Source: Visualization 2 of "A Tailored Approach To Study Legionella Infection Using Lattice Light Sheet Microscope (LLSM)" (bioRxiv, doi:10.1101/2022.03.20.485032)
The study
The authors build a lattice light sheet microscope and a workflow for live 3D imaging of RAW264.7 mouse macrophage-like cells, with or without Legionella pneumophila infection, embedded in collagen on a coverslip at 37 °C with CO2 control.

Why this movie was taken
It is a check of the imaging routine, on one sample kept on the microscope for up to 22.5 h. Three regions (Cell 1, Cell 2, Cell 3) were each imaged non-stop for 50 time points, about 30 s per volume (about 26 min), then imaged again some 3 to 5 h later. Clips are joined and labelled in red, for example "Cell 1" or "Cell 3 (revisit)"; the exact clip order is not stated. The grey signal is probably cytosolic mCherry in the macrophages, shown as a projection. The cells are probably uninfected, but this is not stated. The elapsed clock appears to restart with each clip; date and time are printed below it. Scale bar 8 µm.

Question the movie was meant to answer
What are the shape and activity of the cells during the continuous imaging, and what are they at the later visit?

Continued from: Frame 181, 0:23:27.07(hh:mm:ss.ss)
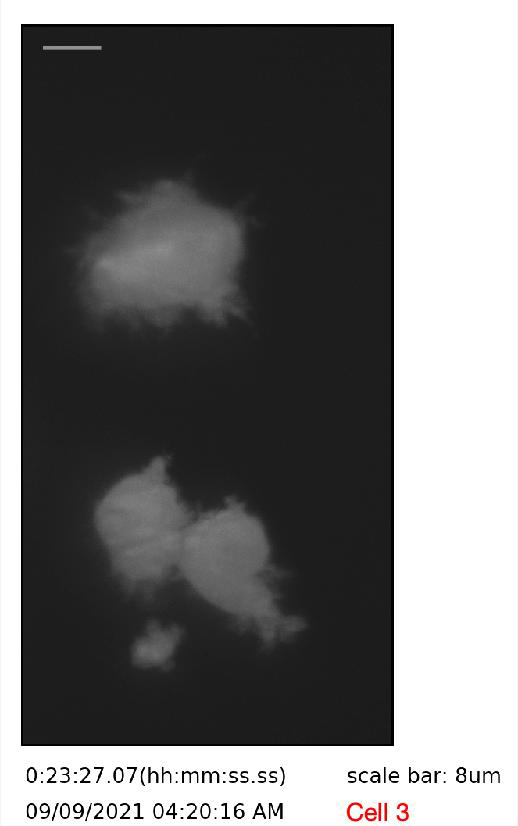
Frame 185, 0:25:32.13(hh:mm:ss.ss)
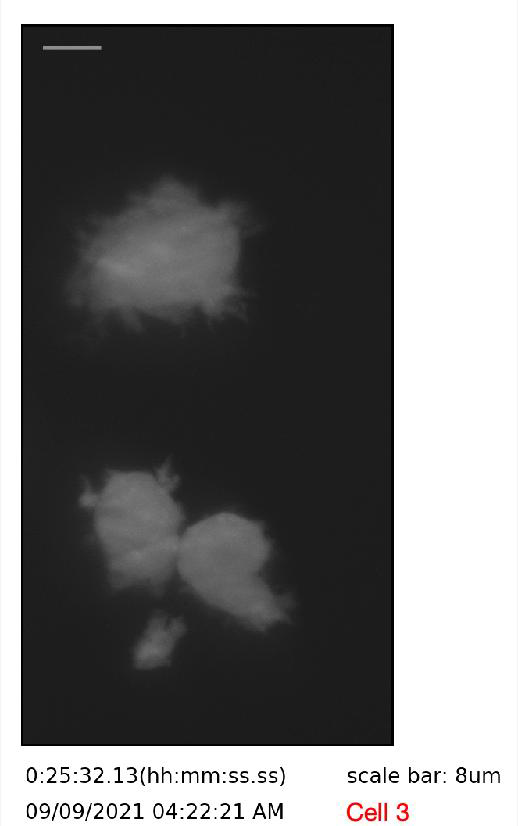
The lower pair keeps rebuilding its protrusions as the continuous run ends, and the left macrophage swaps one large projection for two small ones. Its knobbed top projection collapses to a stub within about 30 s. By 25 min a stalked knob and a forked projection, each about 3 µm long, stand on opposite shoulders, probably because actin assembly restarted at new cortical sites.

The right macrophage remains tapered away from its partner, but its frayed end narrows to a spike at 25 min, then becomes blunter and about 2 µm shorter. Its polarity therefore outlasts individual protrusions. The contact between the two narrows by roughly a third, to somewhere between 4 and 8 µm, much as it had at 12.5 min. Contraction or pulling apart could do this, though rotation could also explain it; they have not separated.

The knobbed body develops a forked tip by 24.5 min, further evidence that it is living. The upper macrophage still bears fringes and filopodia, weakening the suspected protrusion loss. Around the fiftieth volume, neither general rounding nor widespread blebbing is visible.

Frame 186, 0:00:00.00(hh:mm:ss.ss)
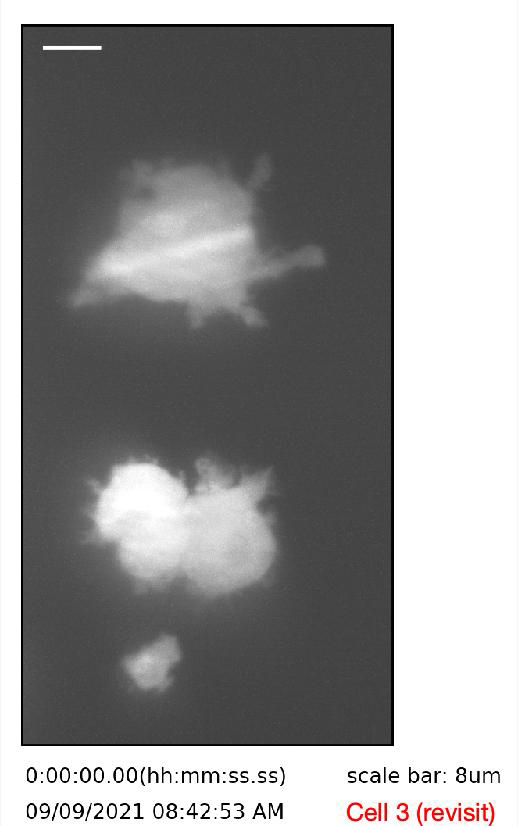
About 4.3 h later by the printed clock, the macrophages, presumably the same cells, remain close to their old positions and still protrude, so continuous imaging did not arrest or kill them. The upper macrophage has exchanged its low fringe for a few long processes: a knob-tipped arm about 10 µm long, a shorter spike and a tapered corner. Actin growth has probably become concentrated at fewer sites.

The lower pair has not separated; its contact now looks roughly 11–14 µm wide, so the earlier narrowing was reversible, or reflected rotation. The right macrophage has lost its tapered end and rounded up, with ruffles and a pointed projection on its upper side, so its polarity did not last for hours. The left one is bilobed and brighter than its partner, which display scaling alone cannot explain; thickening or overlap with another cell could. The cells look brighter on screen, but the background has risen more, so there is no evidence that their mCherry recovered.

The knobbed body persists as a compact, lobed shape, but one frame cannot show whether it is still active.

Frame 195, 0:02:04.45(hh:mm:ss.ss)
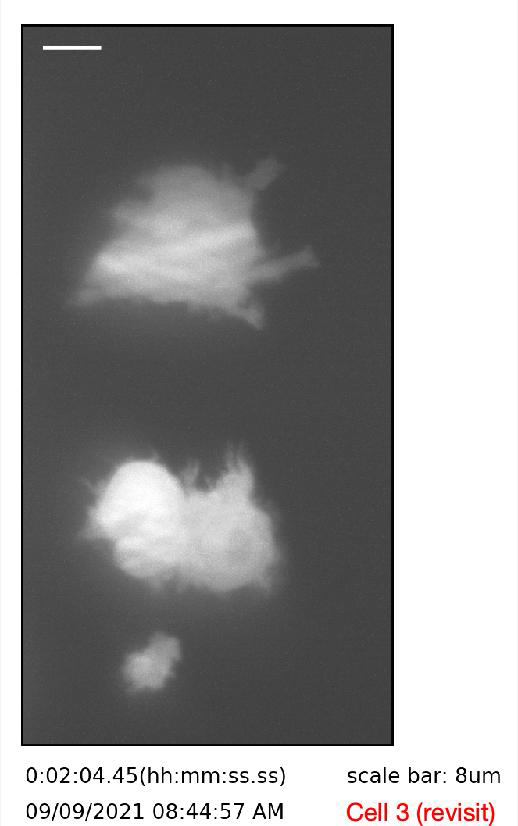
The right macrophage of the lower pair replaces its upper ruffles within a minute or two, so its surface machinery is still working despite the rounded body. Its curled ruffle at the notch narrows to a stalk by 0.5 min and is gone by 1 min, while the pointed projection grows into upright spikes. By 2 min this is a broad base about 6 µm tall, tipped with filopodia, and a thin forked projection has appeared at the notch. Branched actin probably builds the base, with bundled filaments extending from it. The left macrophage changes mainly short flank spikes, and the pair stays joined. Over the whole pair the outline shifts about 0.25–0.33 µm per 30 s, against about 0.4–0.5 µm during the run, so turnover is slower overall.

The upper macrophage loses one lower projection by about 1 min, while its corner process shrinks, then re-extends. Its long arm nearly keeps its length but loses its rounded tip, suggesting a stable shaft with a remodelling end. The single sharp band splits into diverging bands, favouring a shifting cytoplasmic fold.

The knobbed body changes only slightly, so its activity stays uncertain. Hours after continuous imaging, the main cells still protrude without widespread blebbing, though subtler stress cannot be excluded.

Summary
Macrophages sample their surroundings by assembling actin into filopodia, ruffles and arms, then retracting them by disassembly and myosin contraction; ruffling is constitutive in macrophages and rises on activation (PMC8375126). The probable mCherry signal shows cell shape; the actin mechanism is inferred.

Cell 1 (from 11:28 PM) withdrew a roughly 20 µm arm to a thin stub by 5 min, then forked, rebuilt and reshaped it from the same flank through 25.6 min without moving off. At 3:12 AM it was still extended, with blunt upper lobes that it replaced within 2 min.

The Cell 2 pair stayed rounded and joined. Its fringe quietened by 23.5 min, though fine filopodia returned by 25.6 min; about 3 h later it remained joined and locally active.

In Cell 3 (from 3:57 AM), the upper macrophage reorganised its edge, while one of the lower pair polarised from about 14.6 min. About 4.3 h later that cell had rounded, yet built a projection about 6 µm tall within 2 min.

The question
During continuous imaging, Cell 1 and Cell 3 were extended and strongly protrusive, whereas the Cell 2 pair was rounded with short, local activity. At revisits the cells, presumably the same ones, had different outlines but still remodelled within 0.5–2 min, without widespread blebbing. The rate changed differently in each: compared with the run, the outline moved faster in Cell 1 (about 0.5 against 0.3 µm per 30 s), stayed at its late-run level in the Cell 2 pair (0.13 µm), and was slower in the Cell 3 pair (about 0.3 against 0.45 µm).

The movie answers the descriptive question clearly at the outline level: compare the first and last volumes of each run with the 0 and 2 min revisit frames. It only partly shows that imaging is harmless. Signal falls within each run against a steady background, as bleaching would give; at revisits it recovers only partly in Cell 1 and not measurably in the others, whose brighter look matches a rescaled display. Revisits shown last about 2 min, the intervals between visits are unseen, and there is no unexposed control. These clips span about 9.3 h, so they do not test the full 22.5 h.

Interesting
1. Cell 1's arm repeatedly re-formed on one flank between 6 and 25.6 min. A persistent Rac or adhesion site, or a local collagen fibre, could guide it. Confidence is high in the recurrence, low in the cause. Image F-actin, a Rac sensor and collagen together, then inhibit Arp2/3 or myosin.

2. Both pairs remained joined across their visits, over about 3.5 h (Cell 2) and 4.8 h (Cell 3), despite changing contact outlines. They could be adherent daughters or unrelated neighbours. In Visualization 1, imaged on the same dates, a rounded cell becomes two balls that elongate within about 20 min while still joined, so lasting roundness is not simply a division stage. Confidence is fairly high in association, low in origin. Track from before division, and use membrane and midbody markers with mixed-colour cells.

3. Neighbours differed in activity: the rounded Cell 2 pair changed slowly while the macrophage beside it lost and replaced projections within about a minute. Cell-cycle stage, adhesion or light sensitivity could explain this. Confidence is moderate, because depth and focus affect visibility. Quantify 3D surface turnover with a cell-cycle reporter at several light doses, including cells imaged only at the end.

